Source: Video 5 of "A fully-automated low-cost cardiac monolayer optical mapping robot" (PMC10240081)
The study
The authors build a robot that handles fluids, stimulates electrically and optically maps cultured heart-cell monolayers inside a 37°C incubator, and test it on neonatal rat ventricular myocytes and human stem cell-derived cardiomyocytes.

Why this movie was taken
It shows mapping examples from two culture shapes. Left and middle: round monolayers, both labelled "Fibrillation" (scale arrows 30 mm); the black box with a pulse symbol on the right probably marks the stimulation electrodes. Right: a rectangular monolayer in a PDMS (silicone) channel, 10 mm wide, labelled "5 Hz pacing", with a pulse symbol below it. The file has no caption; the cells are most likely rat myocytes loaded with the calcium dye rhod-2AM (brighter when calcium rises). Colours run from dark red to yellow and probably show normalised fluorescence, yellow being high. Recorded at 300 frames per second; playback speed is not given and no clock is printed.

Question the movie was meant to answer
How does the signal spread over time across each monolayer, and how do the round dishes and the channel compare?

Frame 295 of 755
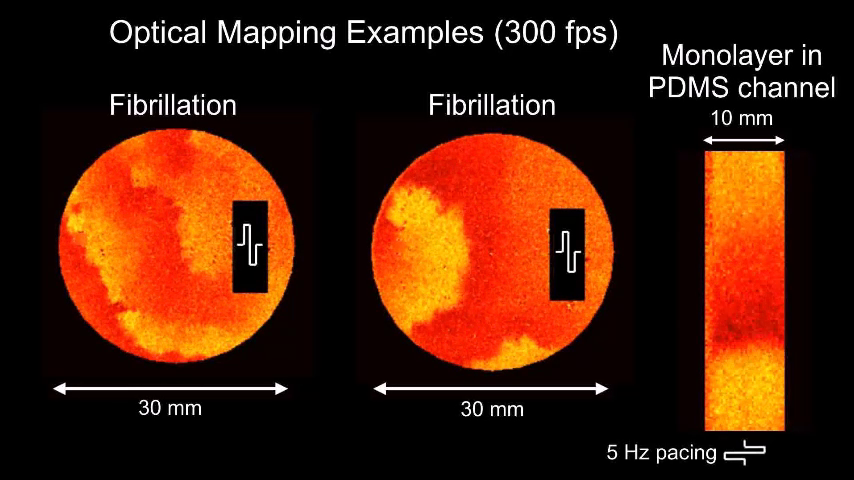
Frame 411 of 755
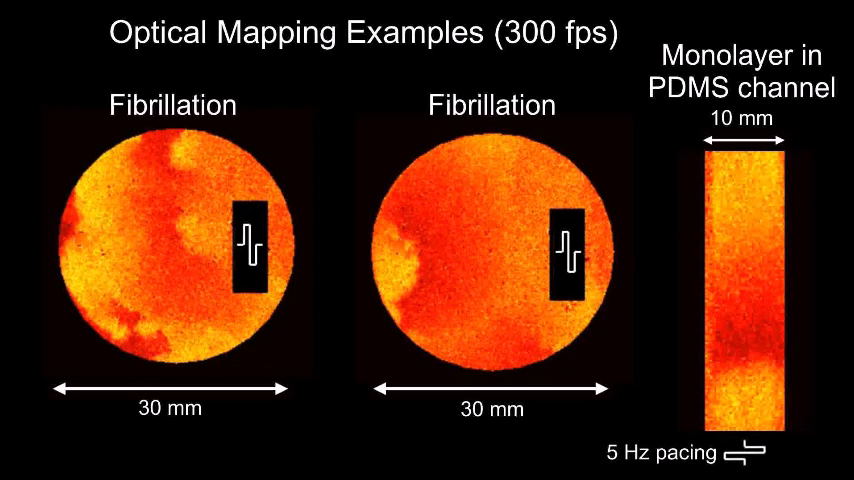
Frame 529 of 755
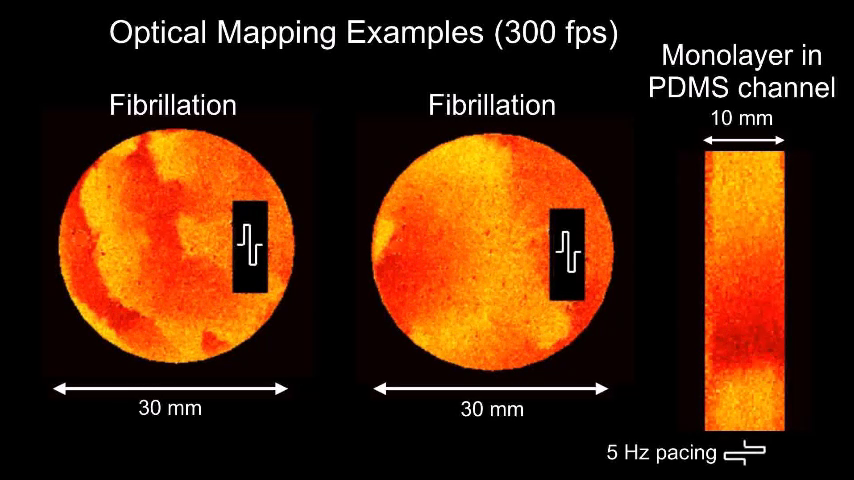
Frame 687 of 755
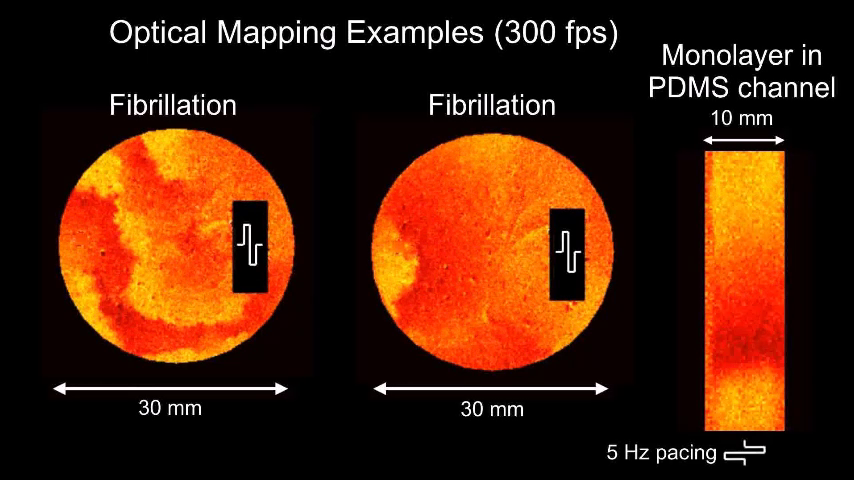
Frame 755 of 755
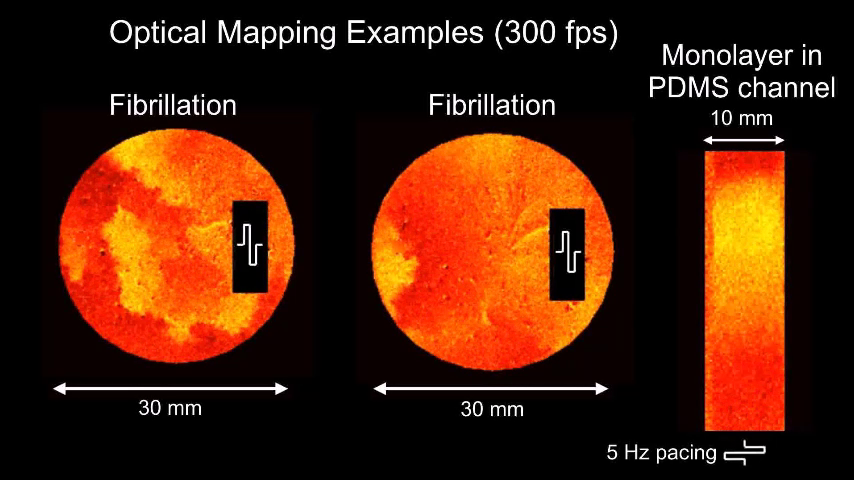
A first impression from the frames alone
Rim conduction time lengthens beat by beat toward block, then resets: a Wenckebach-like pattern in a fibrillating sheet. In the kymograph, the wave starting near frame 218 crosses the sampled rim in about 20 frames and the next, near 291, takes nearly 30. The one near 351 dies partway. The following wave near 413 reaches the far end of the line slightly before the near end, so its direction is reversed. Delays then grow again: almost none near 482, a broken crossing of roughly 27 frames near 557, about 36 near 624, and about 55 near 690, when the wave barely gets through. The notes treat these failures as irregular block. The ordered lengthening suggests either cumulative fatigue of recovery at a depressed rim, or a growing phase lag between two sources that excite opposite ends of the line. Under the second reading the reset comes when the other source gets there first. The earlier waves (about 35 dies, 100 conducts, 161 dies) do not show a full sequence, so the pattern is not proven.

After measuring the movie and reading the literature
Edge zone slips behind a fibrillating heart-cell sheet
In one fibrillating dish of rat heart cells, an edge zone beats more slowly than the middle, so its beats fall later and later and then one is skipped, twice in the recording; the delays first noticed along the rim mostly reflect waves arriving from different directions, and a true fatigue-type block is not proven.

The key control came out against the simplest reading. Two unrelated steady rhythms, given the periods found here, produce growing delays followed by a skipped beat in 99.4% of simulations. A sawtooth of delays therefore cannot by itself show Wenckebach block, and I withdraw the shuffle test I first relied on.

What is seen, in one dish, is this. The left dish divides into zones repeating about every 53, 60, 72 and 85-95 frames, with sharp borders, and the first reader's line spans two of them. On that line the described order is there: delays rise, a wave dies, the next runs backwards, and delays rise again, though one step depends on a few pixels and my last values are smaller than reported. The waves do not share a path. Nine tracked waves travel in widely different directions, and stills show a broad side-on front near 480, a separate breakthrough near 555 and a front running down the rim near 630. Most of the rim-line delay is probably geometric. Against that, the last three waves slow slightly, and some fits are poor.

Inside the rim, at five neighbouring angles, the interior keeps a steady 60-frame rhythm while the zone beyond a nearly fixed line beats about every 72 frames. Its beats slip later and skip twice; the four-then-none pattern holds at 2 of 5 angles in the first group and 5 of 5 in the second. This zone is not a steady clock: it departs from even timing by up to 6.8-10.7 frames at all five angles, against 2.1 at most in the interior, more than simulated steady clocks allow. That favours an edge influenced by the interior, but an uneven source of its own would look similar. Some outer fronts come inward from the rim, so other routes take part. Refractoriness, the direction of drive and cause are untested; only calcium was recorded.

The pattern is absent from the middle dish and channel, and rate zones are absent from the one other fibrillating dish, in Video3.

The authors do not discuss it in the text read. Fig. 1C appears to plot a trace from this border, with waning amplitude, and suggests about 3.4 ms per frame; the channel panel seems to run on another clock.

Fast sources failing into slower tissue are known from simulation, and fibrillatory conduction is known in rat monolayers. This is a small, single-dish example.

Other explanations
1. Two rhythms slipping in phase, interior and an edge source or circuit. For: reproduces the sawtooth in 99.4% of simulations; explains negative delays. Against: needs an edge rhythm that is itself uneven or pulled by the interior. On the rim line the lower-interior phase did not predict delay (rho -0.43, n=7, p=0.34). A source under the electrode head, where signal is low, cannot be excluded. About 35%.

2. One-path Wenckebach along the rim, as first proposed. For: longer delay went with shorter recovery (rho -0.94, n=6; -0.82, n=7), but recovery is computed from the previous delay, so this is circular. The last three waves do slow slightly. Against: headings change from wave to wave. About 10%.

3. Artefact of display, resampling or shadow. Against: interior residual at most 2.1 frames, regular neighbours in the same file, good signal on the left side. About 5%.

Separate question, the rim-line numbers alone: mainly geometric (oblique arrival), about 60%.

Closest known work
Nearest opened: PMC4935945 (passages), simulations of "dynamical Wenckebach block", in which every second wave of a faster spiral fails at a slower-recovering region. Same: faster source, slower region, lost beats. Differs: simulated, 2:1, spreading block.

PMC3564921 (passages): rat ventricular monolayers with myofibroblasts; frequency maps, wavebreaks, fibrillatory conduction. Same tissue and class; beat-by-beat delays are not in the passages read. Its references include Munoz 2007, Auerbach 2011 and Delmar 1989, none opened (PMC3098708 was tried and is not in the open collection).

PMC4829862 (passages): alternans islands in fibrotic rat monolayers. Differs: paced alternans.

PMC4452796: abstract only.

Left as new: only the detailed timing in one dish, an uneven edge rhythm slipping against a steady interior in two groups.

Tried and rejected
Shuffle test on delays: withdrawn, because two steady clocks pass the same pattern. Recovery as predictor: circular. Interior phase and upper-input interval: not significant. Single 12-beat isochrone panels: tangled by overlapping beats. Full FFT map and a planned rotor-core count: out of memory; the count was not repeated. The 5 Hz channel as clock: set aside after the Fig. 1C match. Nine literature searches gave no direct experimental match; a tenth was not used.

